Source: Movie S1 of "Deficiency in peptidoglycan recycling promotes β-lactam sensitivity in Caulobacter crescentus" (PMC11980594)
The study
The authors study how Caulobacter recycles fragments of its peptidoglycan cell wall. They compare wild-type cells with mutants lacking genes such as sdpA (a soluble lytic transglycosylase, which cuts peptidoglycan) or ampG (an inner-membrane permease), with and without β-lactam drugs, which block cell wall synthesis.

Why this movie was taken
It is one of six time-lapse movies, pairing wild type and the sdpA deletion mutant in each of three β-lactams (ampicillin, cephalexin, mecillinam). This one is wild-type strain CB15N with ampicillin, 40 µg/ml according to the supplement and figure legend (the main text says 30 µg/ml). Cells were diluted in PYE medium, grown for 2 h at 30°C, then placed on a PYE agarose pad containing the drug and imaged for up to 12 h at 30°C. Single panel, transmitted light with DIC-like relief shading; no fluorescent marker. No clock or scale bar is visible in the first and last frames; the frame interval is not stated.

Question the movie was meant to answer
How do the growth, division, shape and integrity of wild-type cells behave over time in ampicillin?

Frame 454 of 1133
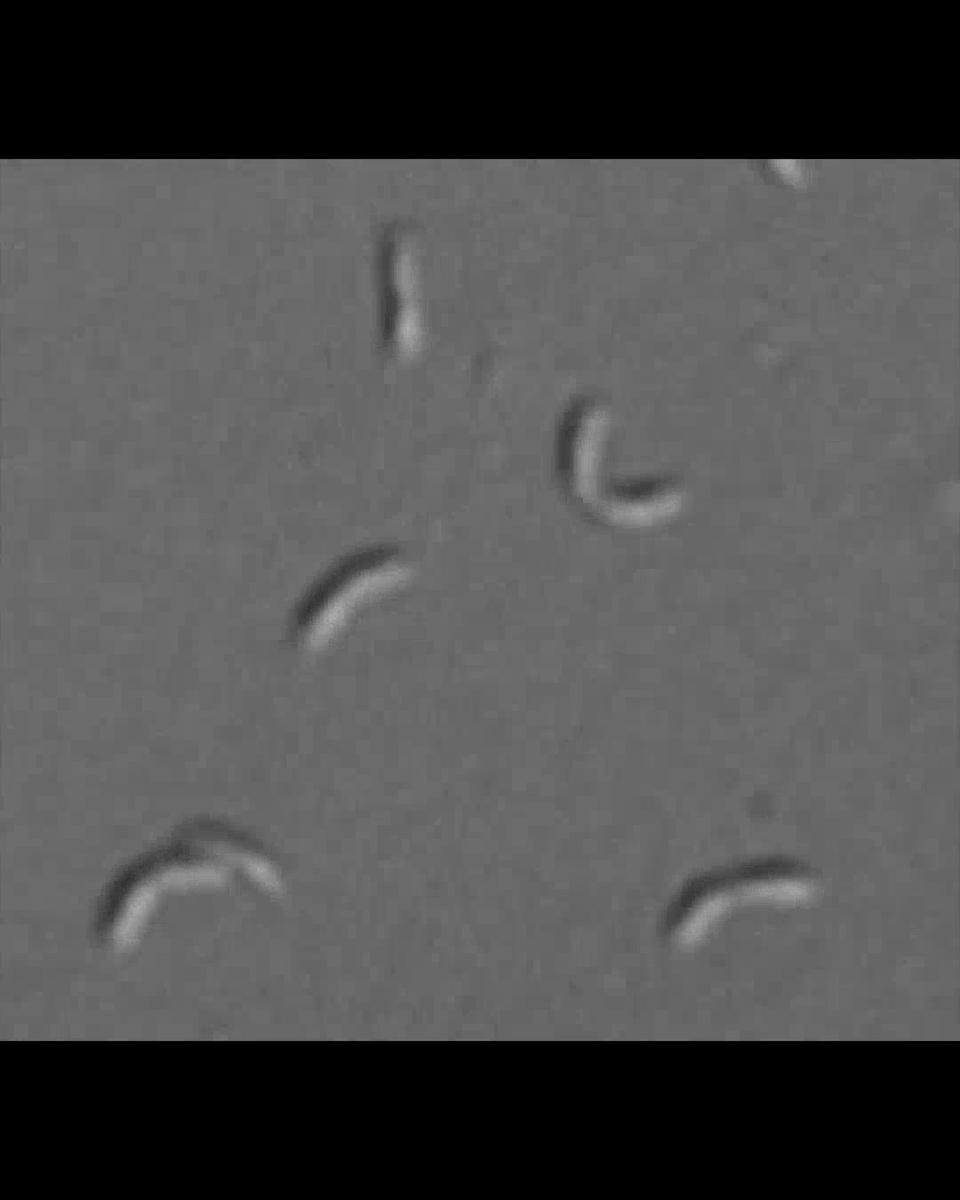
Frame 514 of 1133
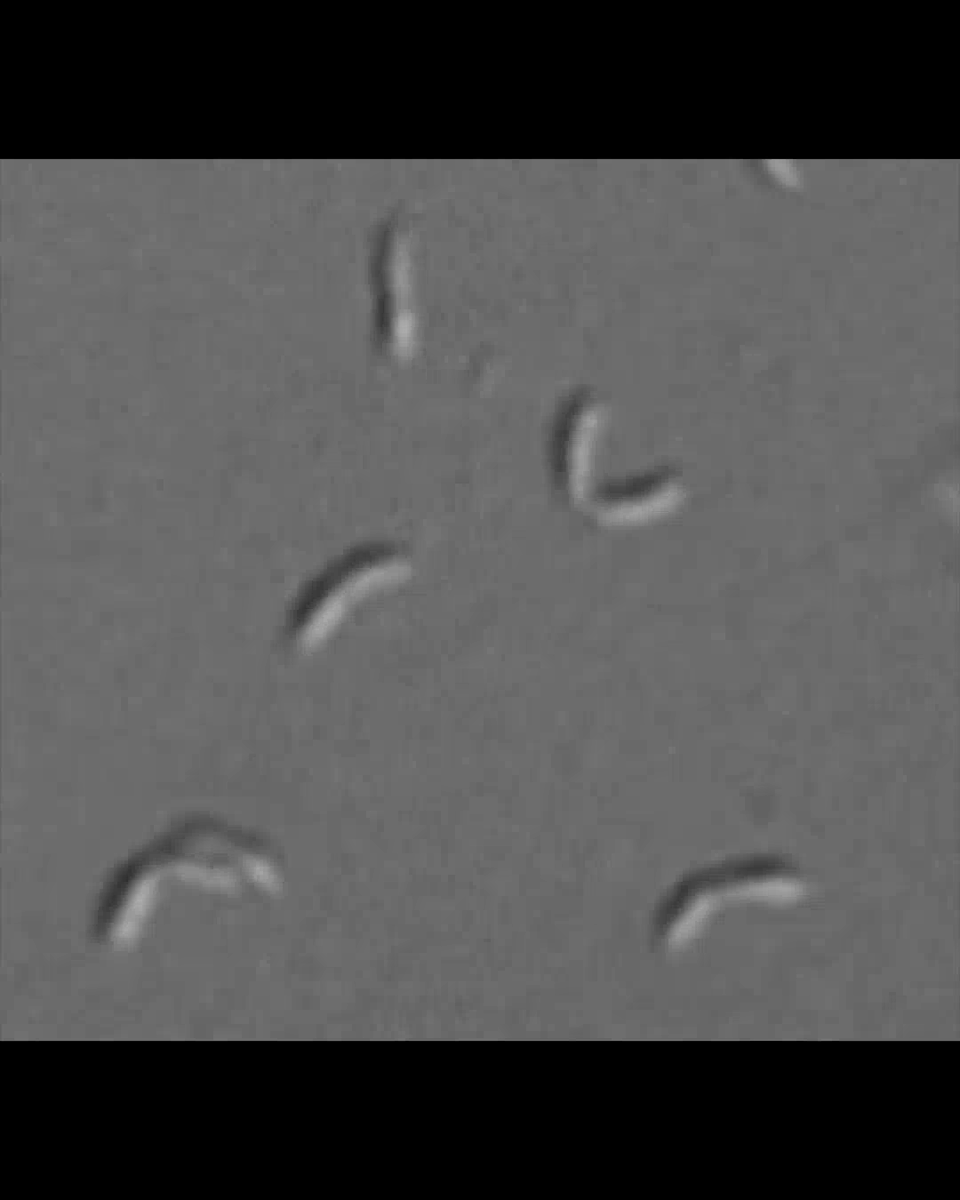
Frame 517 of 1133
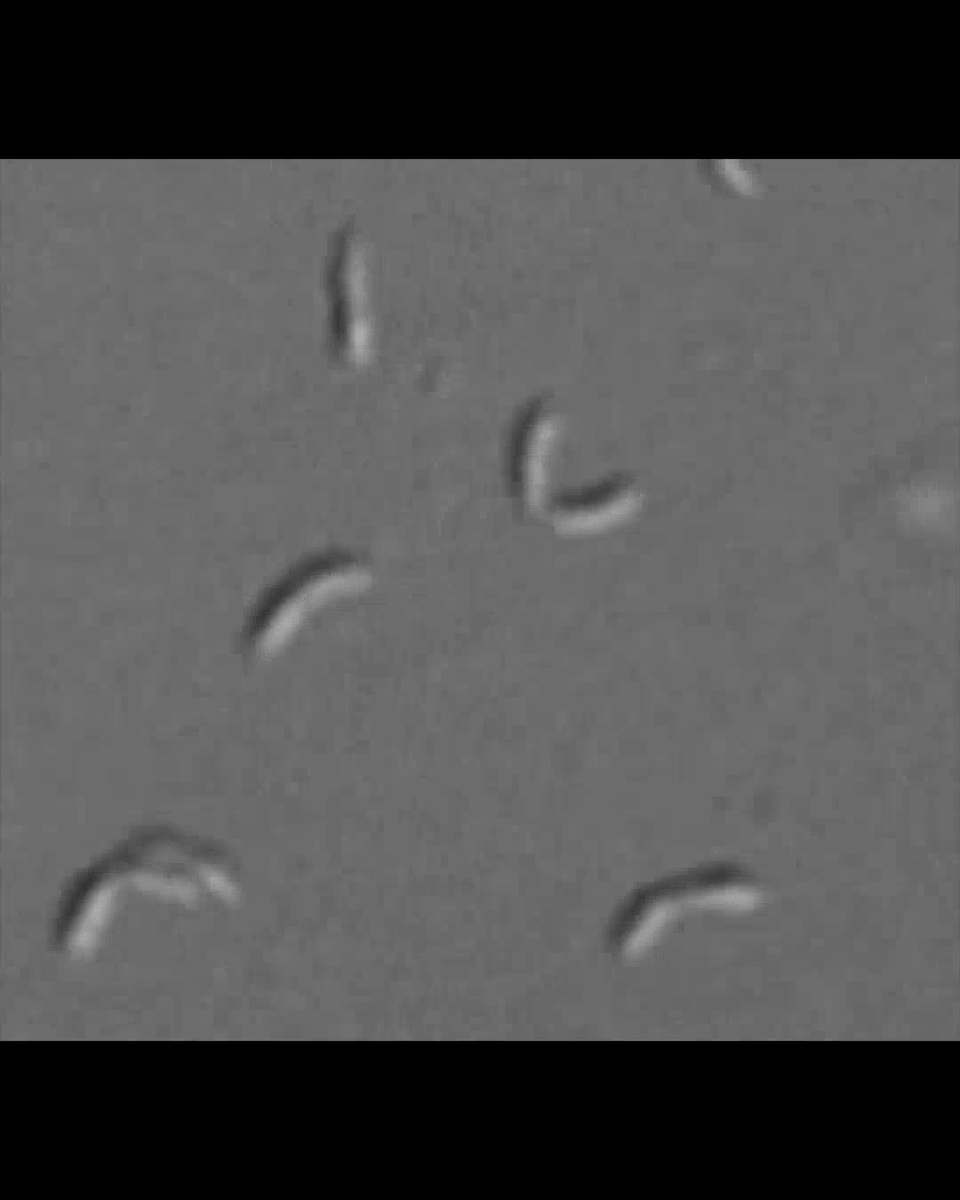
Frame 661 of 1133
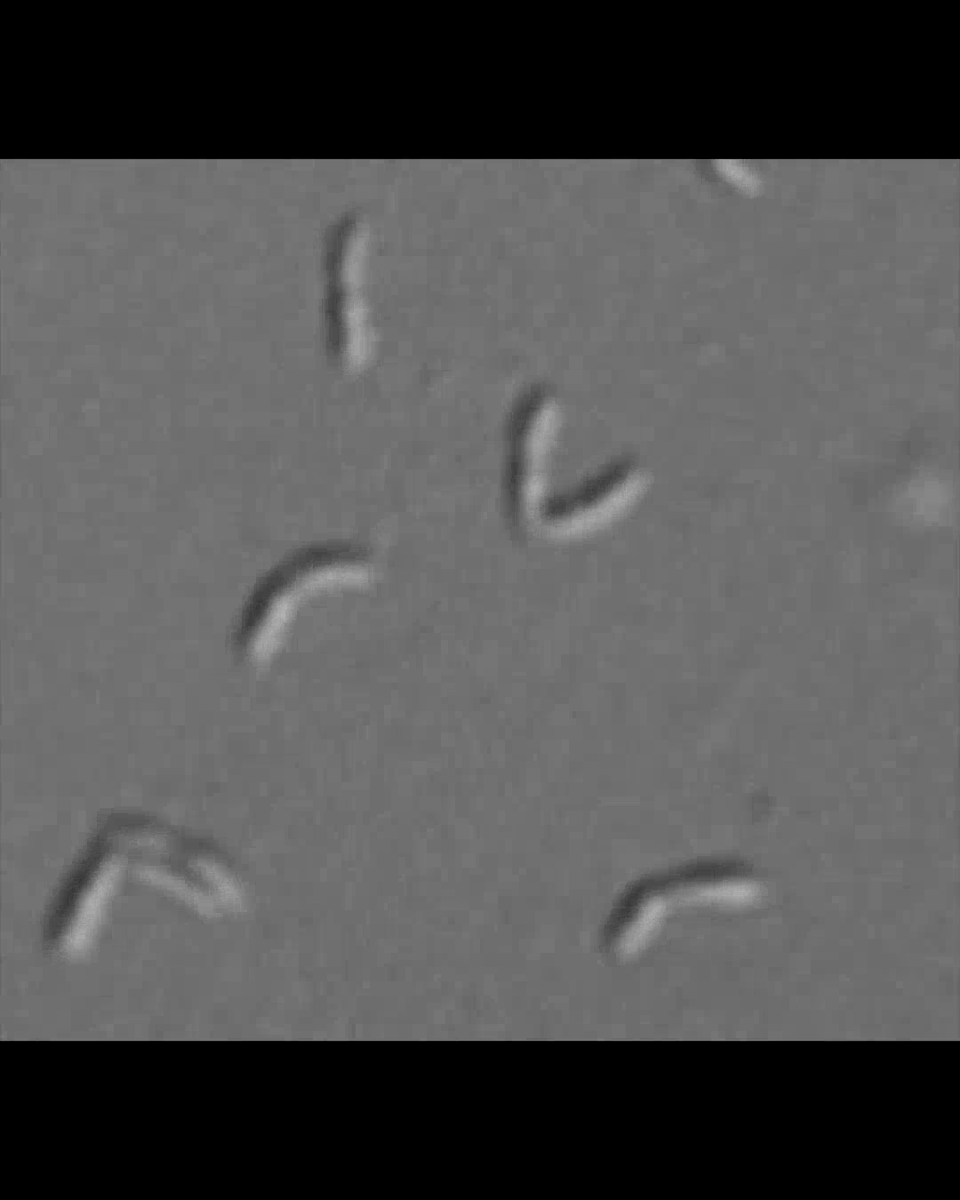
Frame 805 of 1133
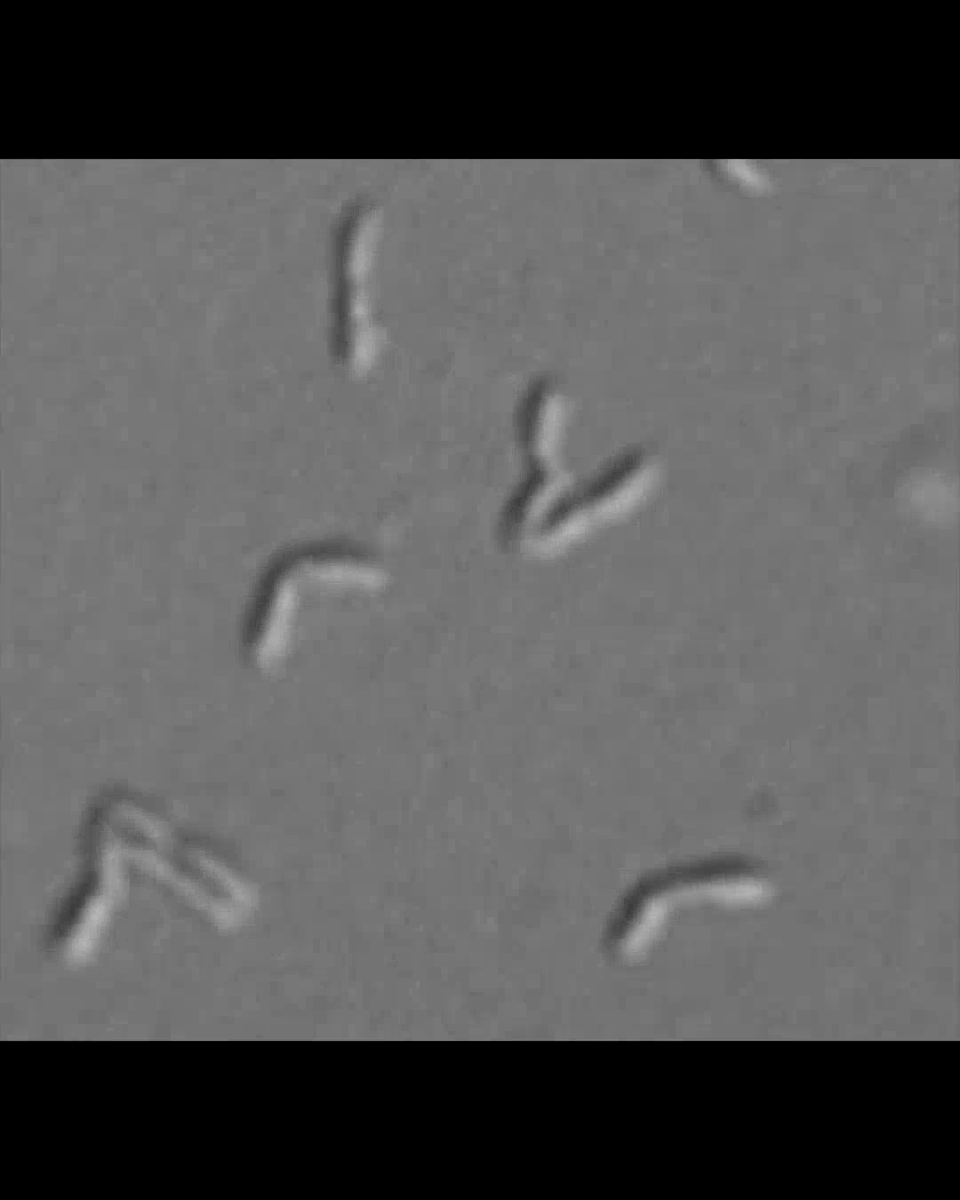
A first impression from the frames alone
Three separate lineages fold into the same shape: inner halves parallel and pushed outward past the first corner, outer halves splayed. Seen: each family first closes at a corner toward the mother's concave side. Both arms then bend at their own middles in the opposite sense, so the inner halves come together and project beyond the old corner while the outer halves open apart. The strongly curved family shows this clearly (711-949), the shortest cell repeats it later (949-1132), and the longest-cell family has a similar dome with two splayed arms (873-1132). Established: rod-shaped bacteria growing end to end can buckle or slide side by side. Inference: the repeat suggests a rule, such as first hinges following crescentin curvature and second hinges being forced the other way because the outer bodies are held by agarose or sisters adhere along their sides. It could explain the late pale domes without any wall swelling.

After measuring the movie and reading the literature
Bacterial families often fold into V, then Y
In ampicillin, 7 of 11 small Caulobacter families that rearranged beyond a first bend (wild type and sdpA mutant together) folded into a V and then pushed their inner halves outward to make a full or partial Y, while their outer tips moved much less than the corner.

No drug-free, crescentin-mutant or holdfast-mutant movie exists here, so the cause of the folding is untested, and four of eleven families that rearranged beyond a first bend went another way.

The reader described three wild-type families folding alike. One does so clearly. In the strongly curved family a corner closes on the concave side; the arms then bend the opposite way and the inner halves become parallel beyond the corner by frame 949. Inner-half angle falls from 76 to 5 degrees, tip spacing ends close to where it began, and apex height roughly doubles. The shortest-cell family probably repeats this, but its pale dome hides whether two bodies are inside. The longest-cell family begins with sisters sliding side by side and is only a loose match. The remaining two stay a V or a straight chain with a late kink.

The sdpA mutant in ampicillin gives the repeat: five of nine isolated families fold V then Y, four on both arms and one on one arm. One slides instead, one filament bends twice in the same sense, and two are still V. With wild type this is seven of eleven. In wild type with mecillinam, none of six families viewed makes the same Y.

A tip test on five mutant families shows the apex moving 13 to 36 pixels while tips move 2 to 10, and the apex moves more than either tip in all five. The drift reference is the tips themselves, so this is relative motion. Against strict pinning, tip spacing rises in several families, for example 84 to 97 pixels in D, and filament G stretches from 114 to 162.

What is seen is therefore compression between ends that move less than the middle, with a first fold along the existing curve in all twelve families that could be scored by eye, although automated curvature signs were noisy. That the ends are old poles, that they adhere, and that crescent shape sets the fold are inferences. Body-wide friction and sister adhesion remain possible. That the domes need no wall swelling holds only where two bodies are visible.

The paper pictures one such family in Fig 4 without comment. Fig 5 has only fixed-time images, and Supplementary Fig 3 could not be opened. Old-pole adhesion and buckling are known in E. coli and P. aeruginosa, and side-by-side arrays in E. coli. The V-then-Y order in a curved species is what I did not find in print: a new case of a known kind, of modest interest.

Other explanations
1. Sister-sister adhesion zips inner halves together. For: inner halves lie flush at 5-8 deg in main curved and sdpA C. Against: alone it does not predict tips moving less than the apex in 5 of 5. 0.15 alone, 0.4 as a contributor. 2. Ampicillin bulging makes the domes. For: domes of the longest and shortest families are pale with unresolved interiors. Against: two full-contrast bodies are seen at that place in main curved and sdpA C. 0.25 for the shortest, undecided for the longest. 3. Friction and generic packing along the whole body, without special poles. For: tip spacing creeps up in D, I, A, B; H slides and G extends. Against: C and E tips move 2.5-5.5 px while their apex moves 22-36 px. 0.25. 4. Crescentin sets both folds. Against: the second bend opposes the first in the 7 Y families. 0.05. 5. Drift or focus artefact: 0.02, drift-independent measures and a repeat in a second movie.

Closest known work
PMC5856753 (opened, passages), nearest: E. coli and P. aeruginosa adhere more at old poles, daughters elongate toward each other, buckle and reposition. Same: polar holding, compression, folding. Differs: straight rods, direct adhesion tests (absent here), and no V-then-Y order in the passages read. PMC2818839 (opened, passages): E. coli sisters slide side by side into 4-cell arrays, depending on substratum and Lpp; our sliding families (main longest, sdpA H, several WT + mecillinam) resemble this. Left as new: only the V-then-Y order in a curved species, 7 of 11 families in ampicillin. PMC4894450 (Caulobacter shape dynamics) and PMC4999543 (fast mechanical separation in Actinobacteria): listings only, not opened.

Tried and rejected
Skeletons were distorted by DIC shading and branched, so angles are hand-read. Debris tracking for absolute drift failed late. Automated curvature signs flip when the longest axis switches, and tracks were lost for several families. The contrast test did not settle one body versus two in domes. Vertex labels for filament G are unreliable in a check, so only its extent is used. I dropped three claims of my first version: that tip spacing is constant in general, that the pattern is reproducible across families, and that G alone proves that the pad allows free extension.

